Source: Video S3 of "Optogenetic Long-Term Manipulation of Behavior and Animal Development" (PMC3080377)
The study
The authors express ChR2 variants with a mutated C128 residue in muscles or neurons of living worms and test what light does to body length, locomotion and larval development. These light-gated cation channels are opened by blue light, close slowly in the dark and can be closed with yellow light.

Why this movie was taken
It belongs to the locomotion test. ChR2(C128S)::YFP is expressed from the glr-1 promoter in the command interneurons, which regulate the direction and likely the speed of crawling, and in some additional neurons. Single panel, transmitted-light view of a worm (young adults were used, on agar without food in this assay); no fluorescent marker is followed. An opening title card gives blue light (450–490 nm, 2.1 mW/mm²) for photoactivation and yellow light (565–595 nm, 6.1 mW/mm²) for photoinactivation; pulses in the assay lasted 1 s. The red field is probably low-intensity red viewing light. Stated rate 15 frames per second; many frames are repeats; no clock or scale is known.

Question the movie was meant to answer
Does the worm's locomotion change after the blue light and after the yellow light, and if so how and for how long?

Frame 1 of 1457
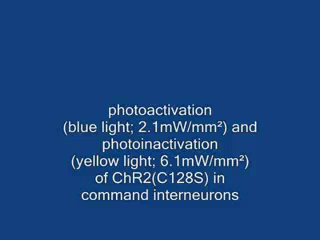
The crawling worm is driven by a small motor circuit whose direction is set by the command interneurons. In other work, AVA, AVD and AVE mainly promote backward crawling through A-type motor neurons, while AVB and PVC mainly promote forward crawling through B-type motor neurons. These motor neurons contract body-wall muscle on one side, and inhibitory neurons relax the opposite side, so bends travel along the body and push it over the agar. Normally one command group dominates, giving long forward runs broken by short reversals.

The glr-1 promoter places ChR2(C128S)::YFP in both groups and in some additional neurons, so blue light should depolarize competing drivers together. Reversal, stalling or uncoordinated bending are all plausible outcomes. Because the C128S channel closes slowly, a brief pulse could keep these neurons depolarized long after the light ends, and yellow light should close the channels early. The test is whether behaviour changes after blue, outlasts the pulse, and recovers after yellow.

The worm's present state is unknown: this frame is only the title card naming the two light treatments, with no animal in view. Its crawling before the blue light will have to serve as the baseline.

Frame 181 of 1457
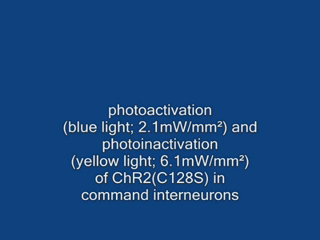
The worm's motor circuit still cannot be read, because the title card fills this whole interval and no animal has appeared. The card is therefore not baseline, and it says nothing about crawling before the light or about any delay in the response. It lasts roughly 6 s if the 15 exposures per second are each stored twice, as the repeated frames suggest. The card's own background is not the photoactivating light.

The two irradiances it lists do bear on what to expect. C128 mutants stay open for a long time, so they gather open channels over a light exposure and need relatively little blue light. In other work C128S closes on its own with a time constant near 106 s and can be shut early by longer-wavelength light [PMC2780714]. The stronger yellow dose is probably meant to shut most channels within a short pulse. If some stayed open, the interneurons could remain partly depolarized and the worm's recovery could be incomplete.

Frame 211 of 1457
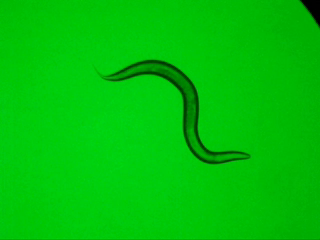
The worm's motor circuit holds an orderly crawling posture: the first view of the animal shows smooth, alternating bends from the blunt head to the whip-like tail. A bend toward one side behind the head gives way to an opposite bend in the rear half. This fits body-wall muscle shortening on the inside of each bend while the muscle across from it is relaxed, probably through cross-inhibition by GABA motor neurons. The body is neither coiled nor kinked, so bending is not grossly disordered.

One posture cannot show which command group is winning, because the same shape serves forward and backward crawling; that needs the direction in which bends travel.

Whether this is true baseline is also open. The field is not the expected red viewing light, and its spectrum is unstated. Shorter-wavelength viewing light could open some C128S channels or close open ones, so I would not yet assume the interneurons are unstimulated.

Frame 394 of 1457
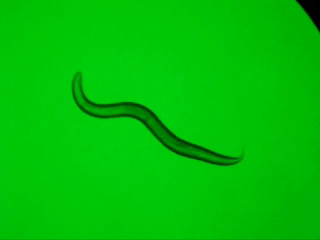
The forward-driving side of the circuit is probably in control. Throughout these roughly 6 s, bends start behind the head and pass toward the tail while new bends of opposite sense form at the head, which is the forward pattern. In other work this reflects AVB and PVC drive onto B-type motor neurons, with each segment's bend helping to trigger the next. Same-sided head bends recur about every 2.5 s, and the wave runs along the body at about a fifth of body length per second. These times assume that each exposure is shown twice.

The worm also ends up facing nearly the opposite way, but this is probably not a turn that it crawled. Early on, a moderately deep head bend forms, and then the whole body, the tail included, swings round by about 100° in roughly 1 s while the bends keep passing back as before. A worm following its head would turn its rear last, so the dish was probably rotated. No reversal or closed omega shape occurs.

No light pulse is marked, so this serves as working baseline. Such coordinated crawling argues against strong channel opening by the viewing light, but weak activation remains possible.

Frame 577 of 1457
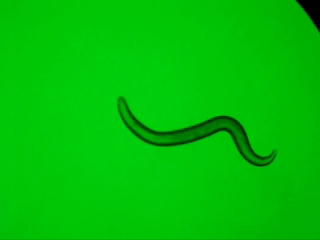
The worm switches from forward to backward crawling within about 1 s of the first blue pulse. For roughly the first 2 s of the interval bends still run from head to tail at the earlier pace, so AVB/B-type output was in control when the blue-light caption appeared for about 0.5 s. The head then sweeps into a tight curl, the forward wave stops, and the body nearly holds its shape for a few tenths of a second. The head straightens, the tail hooks, and bends begin to run from tail to head, covering about two-thirds of the body length in the next 3 s.

In other work tail-to-head bending appears when AVA, AVD and AVE drive A-type motor neurons and AVB/PVC output is weaker. The glr-1 promoter is active in both groups [PMC3397962], so depolarizing them together seems to have favoured the backward side rather than causing paralysis. The brief hold may be the two drives competing, which is a guess. The reversal already outlasts the caption by about 3 s, as slow C128S closing predicts.

Bending stays coordinated. One switch could still be spontaneous, since reversals are common in worms off food, or an avoidance of blue light through LITE-1.

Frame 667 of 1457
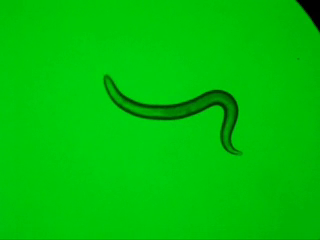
The worm keeps crawling backward for about 3 s, so the reversal circuit now looks firmly dominant about 7 s after the blue pulse. Successive bends arise at the tail and run toward the head with a cycle of about 3 s, and the worm nearly returns to its starting posture. Late in the interval, relative to a speck apparently on the agar, the rear bend stays almost fixed while the tail extends away, as expected when a worm slides backward through its own bends with little slip. The wave also slows toward the end, to about a quarter of its earlier speed. That speck moves too, so the field is probably being shifted to follow the animal.

AVA-led drive to A-type motor neurons probably sustains this rhythm, with B-type output weak. The anterior briefly flattens, but there is no lasting stall or coiling. A reversal this long after a short pulse fits C128S channels that stay open and hold the interneurons depolarized. A prolonged spontaneous reversal would look the same, so persistence alone does not prove channel activation.

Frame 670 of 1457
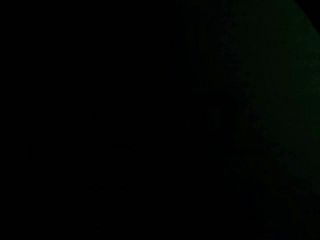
The worm's crawling cannot be followed at this moment, because the viewing light falls almost to nothing within about 0.1 s. That is a small part of its roughly 3 s bending cycle, so the motor circuit was probably still running the backward rhythm when it was lost from view. The field edge stays in place and faint light lingers on one side, which suggests a shutter or filter moving across the light path. The blue pulse was marked about 7 s ago, so this may be preparation for the yellow light.

Darkness alone should not quickly reset the interneurons. In other work C128S closes on its own with a time constant near 106 s [PMC2780714], so most channels opened by the blue pulse should still be open.

The worm enters this switch already reversing. Backward crawling afterward would therefore fit persistent depolarization, whereas a stall, loss of coordination or abrupt return to forward movement would suggest that the light change itself had acted.

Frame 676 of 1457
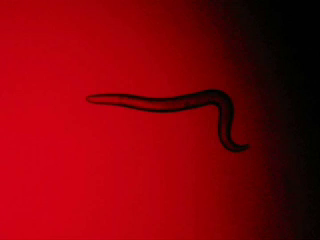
The worm comes through the switch with its motor pattern intact. When it reappears about 0.2 s later, the anterior half is nearly straight, a deep bend sits in the rear third and the tail curls the opposite way. This resembles the posture of the preceding reversal, and the rear bend lies about where its slow headward travel would have carried it. Backward drive therefore probably continued, and a long cut in the recording is unlikely.

The dimming now looks like a change to red viewing light. Closed C128S channels absorb red poorly, so this light should add little depolarization to the command interneurons. Channels opened by the earlier blue pulse should mostly persist, although weak red absorption by open channels might slowly close some. Crawling from here until the yellow pulse therefore tests whether the reversal outlasts both the blue pulse and the first viewing light.

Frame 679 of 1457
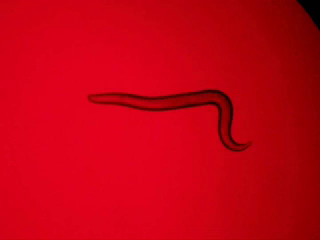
The worm is probably still crawling backward as the red viewing light finishes coming on. In about 0.1 s, the body slides tailward by roughly 1–2% of its length, while the deep rear bend stays almost in place. A shift of the whole field would have carried the bend along too, so the body appears to be sliding tail-first through its own bend. The step is very small, however, and needs confirming over a longer stretch.

If so, the AVA-led drive to A-type motor neurons inferred earlier has survived the change of light, with no sign of a stall, straightening or coiling. A sudden change in interneuron drive seems unlikely, but 0.1 s is too short to exclude a slow one.

The field is now almost fully lit and no yellow pulse is marked, so this continuing reversal belongs to the period after blue and before yellow.

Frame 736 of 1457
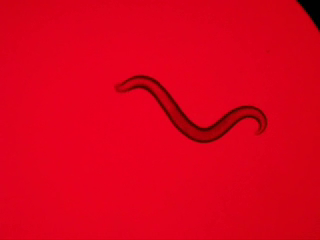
The reversal continues under red light, confirming what the previous moment only hinted at. The bend that began close to the tail moves steadily toward mid-body over about 2 s, the opposite bend ahead of it passes into the anterior, and a new bend hooks the tail tip the other way. This tail-to-head sequence fits sustained AVA-led drive to A-type motor neurons. The rear of the body now cycles in about 3.7 s, slightly slower than the earlier 3 s or so.

The straight anterior curves smoothly as the wave reaches it, so its flatness was a passing phase rather than lost muscle tone. The head tip also flicks from side to side in less than a second, faster than the body wave, probably under its own head motor neurons. Some of these, such as RMD and SMD, are also glr-1 cells [PMC3397962] and so may carry the channel.

The worm has now reversed for about 8 s after a blue pulse of 1 s or less, and 2 s of red light has not stopped it. The interneurons behave as if they were still depolarized.

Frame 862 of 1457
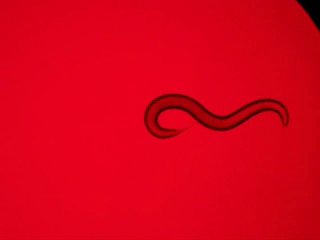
The worm ends its reversal within about 1 s of the first yellow pulse, closes an omega turn and leaves crawling forward, nearly opposite to its earlier heading. At the start the backward wave is still running. The yellow-light caption then appears for about 0.5 s, the anterior begins to curl deeply to one side, and the rear bend slows, stops and starts to pass back toward the tail. By about 1.2 s after caption onset the head lies against the trunk and the body forms a closed loop. By about 2 s the head has slid past the tail and leads away, and the loop stays almost in place while the rest of the body is drawn through it. Bends now form at the head and pass toward the tail.

AVA-led drive has therefore probably given way to AVB/B-type output, as expected if yellow light closed the C128S channels. In other work, SMD and RIV neurons help produce the steep, usually ventral bend, but the ventral side cannot be identified here. SMD is itself a glr-1 cell [PMC3397962], so it may have been affected by the light directly. The head alternates sides faster than the reversal rhythm.

A long reversal followed by an omega turn is also normal reorientation off food, so one event does not prove that yellow light ended it.

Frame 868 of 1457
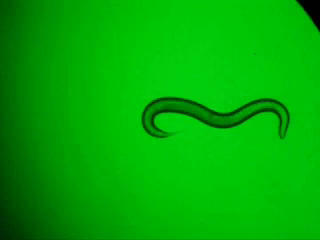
The worm crawls forward through the change of light, so AVB/B-type output is probably still dominant. In about 0.2 s the head tip leads on around its bend and the tail tip is drawn forward, each by roughly 5% of body length, while the mid-body bend stays nearly in place. The body is following its own track with little slip. This modest, matching step makes a long cut during the dark gap unlikely, and the worm shows no stall, coiling or reversal.

The field has returned to the light under which the blue pulse was marked, after the yellow pulse was marked in the red field. The two fields therefore probably reflect the filter sets for blue and yellow excitation, and this change may prepare a second trial. The light now has shorter wavelengths than red, so C128S channels could slowly start to open again. In this same light before the first pulse, however, the worm crawled forward steadily. The crawling from here is both the recovery after yellow and the baseline for any second blue pulse, and 0.2 s is too short to judge either.

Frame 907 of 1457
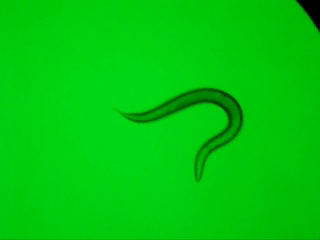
The worm keeps crawling forward for another 1.3 s, so AVB/B-type output probably still dominates. The head curls deeply to one side, then opens into an opposite bend within about 0.6 s, while the mid-body bend passes back toward the tail and the tail hook straightens. The steep anterior bend stays fixed relative to the agar speck as the body is drawn through it, so this is propulsion with little slip.

The worm advances by roughly a quarter of its length, about a fifth of its length per second, which matches its pace before the first blue pulse. So far there is no slowing, reversal or stall. The deep head curl never closes against the body, so it looks like a steering bend rather than another omega turn.

Forward movement has now lasted about 3 s since the omega turn, as expected if the yellow pulse closed most C128S channels. This viewing light has not brought the reversal back. No second blue pulse is marked.

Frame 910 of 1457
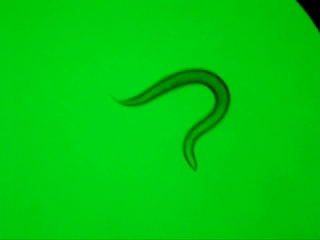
The worm is still crawling forward, so AVB/B-type output probably remains dominant. Most of the apparent leap of its body comes from the field being moved under the fixed light aperture. Measured against the large mid-body bend, the tail tip is drawn forward and the head tip pushes ahead by a similar amount, roughly 4% of body length. This assumes that the bend holds its place on the agar, as it did before.

The head also flexes to deepen the bend just behind it, opposite in sense to the mid-body bend. The head motor circuit is therefore still starting a new forward wave, which the body has yet to receive.

A 4% advance in a little over 0.1 s is close to the recent pace, given the repeated frames, so there is no sudden change of speed. The worm shows no stall, reversal or coiling, and the illumination is unchanged.

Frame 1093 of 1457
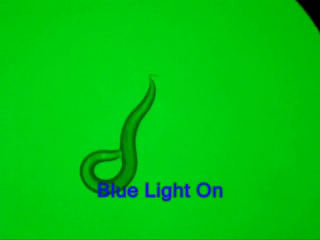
The worm crawls forward for about 5.5 s, steers into a deep coil, and stops advancing just as the second blue pulse is marked. The mid-body bend passes back to the tail within about 2 s while new bends form at the head, so AVB/B-type output probably still dominates. The wave speed matches that before the first pulse, which means that locomotion had recovered after yellow. The head then curls steadily to one side and closes into a tight coil against the trunk about 0.7 s before the caption.

In that 0.7 s the rear is still being drawn forward. From the first captioned frame the tail tip stays in place, a new bend forms in the rear, and the loop widens while the head tip slides along the trunk. The first widening may start slightly before the caption.

The coil therefore cannot be credited to photoactivation, but the arrest of forward progress can be: it is almost simultaneous with the caption, as fast depolarization of the command interneurons would allow. A worm can also pause in a deep turn by itself. The unchanged field suggests the camera does not record the blue light. The preceding 9 s or so of forward crawling in this light is the baseline for this second trial.

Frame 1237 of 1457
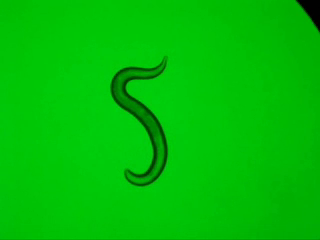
The worm abandons its turn and reverses within about 2.5 s of the second blue pulse. The head pulls away from the trunk about 0.7 s after the caption appeared, so the loop opens instead of being drawn past it, and a bend hooks the tail. Body posture then barely changes for about 1.2 s while the head curls, before the tail bend runs through mid-body toward the head. An opposite bend follows, so the earlier forward drive has given way to coordinated backward crawling.

Both command groups should carry the channel, so this outcome suggests that AVA-led output to A-type motor neurons wins when they are depolarized together. The glr-1 promoter is also active in AIB and RIM [PMC3397962], and depolarized RIM lengthens reversals in other work [PMC8570696], which could tip the balance. The reversal lasts well beyond the caption of about 1 s, as slow C128S closing predicts. Its rhythm, roughly 4 s per cycle, is slightly slower than that of the first reversal, and the wave slows again late in the interval.

This is the second switch from forward to backward after two blue pulses, which makes coincidence less likely. Blue light can itself trigger avoidance through LITE-1, however, so the timing supports photoactivation without proving it.

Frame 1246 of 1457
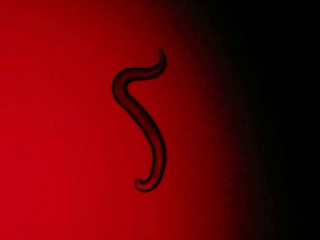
The worm is probably still reversing about 6 s after the second blue-light caption appeared, so AVA-led drive to A-type motor neurons appears to outlast the pulse. Over about 0.3 s the rear bend stays nearly in place while the tapered tail extends beyond it by roughly 4% of body length and hooks more strongly. The body ahead of that bend straightens and the head curls tighter, as if the next bends were moving headward. The dark gap and filter shift make this a short sample, but there is no arrest.

The return of the red field probably means the yellow filter set is moving in, as in the first trial; no second yellow pulse is marked yet. C128S channels could therefore still be open and holding the interneurons depolarized.

The first reversal also survived this light change and ended only after the yellow pulse. Persistence now would repeat that pattern, and prompt return to forward crawling after yellow would be the informative result.

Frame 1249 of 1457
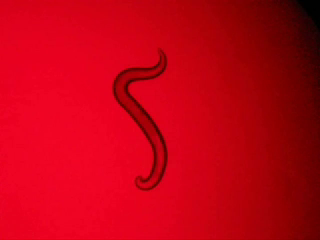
The worm is probably still sliding backward as the red field finishes coming on, so AVA-led drive to A-type motor neurons appears to persist. Within about 0.1 s the body seems to slip slightly tailward, by about 1–2% of body length at most, while the deep rear bend hardly moves. The same posture is otherwise kept, with no straightening, extra coiling or arrest. A step this small is close to what brightening edges could mimic, so it supports the preceding reversal only weakly.

No second yellow pulse is marked. If C128S channels opened by the blue light remain open, their slow closure could still be depolarizing the command interneurons, and 0.1 s is too short to show any gradual loss of that drive. This moment is therefore best treated as the pre-yellow state: a coordinated, probably continuing reversal.

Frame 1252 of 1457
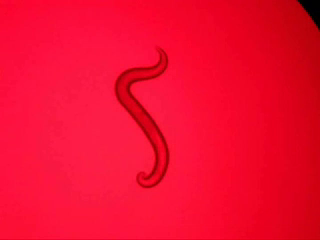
The worm holds its reversal posture as the red field reaches full brightness, and no clear movement can be read in about 0.1 s. The curled head shifts slightly, but the tail tip and the deep rear bend stay within about 1% of body length of their places. At the preceding slow pace the body would move hardly more than this, and the bright field thins the body's outline. The step therefore neither confirms nor contradicts continued backward drive.

The worm shows no straightening, new coiling or switch to forward crawling. AVA-led drive to A-type motor neurons is probably still present, as it was just before the light change.

The same brightening in the first trial did not end the reversal, and no second yellow pulse is marked, so this moment cannot be read as photoinactivation. Persistent C128S depolarization remains possible but untested.

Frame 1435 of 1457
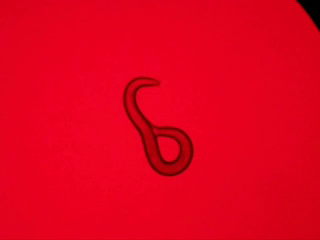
The worm ends its reversal and begins forward crawling within a few seconds of the second yellow pulse. Tail-to-head bends continue until the caption, about 8 s after the blue one, so backward drive outlasted the 1 s pulse, and more than 2 s of red light had not stopped it. The caption lasts about 1 s. By 1–1.5 s after it appears the rear bend has stalled while the head curls deeply. By about 2.5 s the head meets the trunk and closes an omega loop, and by about 3.5 s the head leads away with the tail drawn behind it around the loop.

AVA-led output to A-type motor neurons has therefore probably given way to AVB/B-type output, as expected if yellow light closed C128S channels and the command interneurons repolarized. In other work, hyperpolarizing glr-1 neurons with yellow-green light through the proton pump Arch likewise ends touch-evoked reversals and returns worms to forward movement soon after the pulse [PMC3397962].

The same sequence followed the first yellow pulse, so photoinactivation is better supported than by one event. One animal without a control still cannot exclude spontaneous turns. Forward crawling has only just resumed here, so full recovery in this second trial is not yet shown.

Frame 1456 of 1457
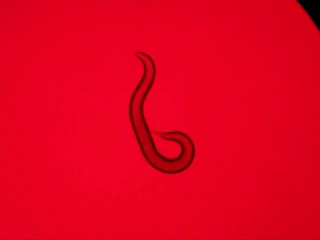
The worm drives forward out of its omega turn, strengthening the reading that AVB/B-type output has replaced AVA-led backward drive. Over 0.7 s the head straightens from its bend and then flexes to the opposite side, starting a new forward wave. The loop holds nearly the same place while the rear body is drawn around it, and the tapered tail emerges from against the trunk. The head swing resembles that after the first reversal, so the head circuit is not visibly impaired.

The recording ends before the tail clears the turn or a full wave reaches it, so forward crawling has resumed but its speed and persistence remain untested in this trial. After the first yellow pulse, by contrast, the worm crawled forward for almost 9 s at its original wave speed. In this animal, both blue pulses were followed by reversals that outlasted the pulse and went on until yellow, and both yellow pulses by an omega turn and forward movement. This fits slow C128S closing in the command interneurons ended by yellow light, although without a control, avoidance of blue light and spontaneous turns remain possible.

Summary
Command interneurons set crawling direction. In other work, AVA, AVD and AVE drive backward movement through A-type motor neurons, while AVB and PVC drive forward movement through B-type. Bends travel opposite to crawling.

The movie shows two full blue–yellow trials. Times assume that each of 15 exposures per second is stored twice, as the motion between frames and the roughly 1 s captions of the second trial suggest. After a 7 s title card the worm crawls forward for about 8 s. The first blue pulse is marked near 15.3 s, and within about 1 s the forward wave stops and the worm reverses. The reversal continues through the change to red light at 22.5 s until the first yellow pulse near 24.8 s. The backward wave then stalls within about 1 s, an omega turn follows, and the worm leaves forward by about 27 s. It crawls forward for almost 9 s, through the return of the first light, and enters a deep coil. The second blue pulse is marked near 35.8 s: forward progress stops at once, the coil opens, the body holds for about 1.2 s, and a reversal is under way by about 38 s. It persists into red light at 41.5 s and until the second yellow pulse near 43.9 s. Another omega turn follows, and the worm is moving forward when the movie ends. AVA-led output probably won after blue light, although both command groups should carry the channel.

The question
Yes, in this one animal, twice. After blue the worm changes from forward crawling to a coordinated reversal, about 1 s after the first pulse (frames 460–490) and about 2.5 s after the second (frames 1075–1150). The reversals last until yellow, about 9.5 s and 8 s after blue onset, far beyond a pulse of about 1 s, and more than 2 s of red light alone ended neither. After yellow the backward wave stalls within about 1–1.5 s. The head closes an omega loop by 1.2 s (frame 781) and 2.4 s (frame 1390), and leads forward by about 2 s and 3.5 s. After the first yellow pulse, forward waves return to their original speed, about a fifth of body length per second. This fits slow C128S closure cut short by yellow light. How long a reversal would last without yellow is not shown. Without an untreated control, blue-light avoidance and spontaneous turns are not excluded.

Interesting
1. Both reversals remain coordinated although forward and backward command cells should be depolarized together. The glr-1 promoter is also active in RIM and AIB [PMC3397962], and depolarized RIM lengthens reversals in other work [PMC8570696], so these cells may tip the balance. Confidence is low for the mechanism. Express the channel in AVA, AVB or RIM separately. Compare worms raised without all-trans retinal, which lack functional channels, and lite-1 mutants, which lack the main blue-light avoidance.

2. After each blue pulse the worm holds its body posture while its head curls, for a few tenths of a second the first time and over 1 s the second, when it was in a deep coil. Forward and backward drives may compete before AVA output wins, and a turn in progress may slow the switch. Confidence is low, from two events. Image calcium in AVA and AVB, and time pulses to different phases of crawling.

3. Both reversals end in an omega turn rather than a simple switch to forward crawling. Loss of AVA drive may release the normal turning program, possibly through SMD and RIV; SMD is itself a glr-1 cell [PMC3397962]. Confidence is high that the turns occurred, low for the mechanism. Vary the yellow-pulse delay, score turns, and silence those neurons.

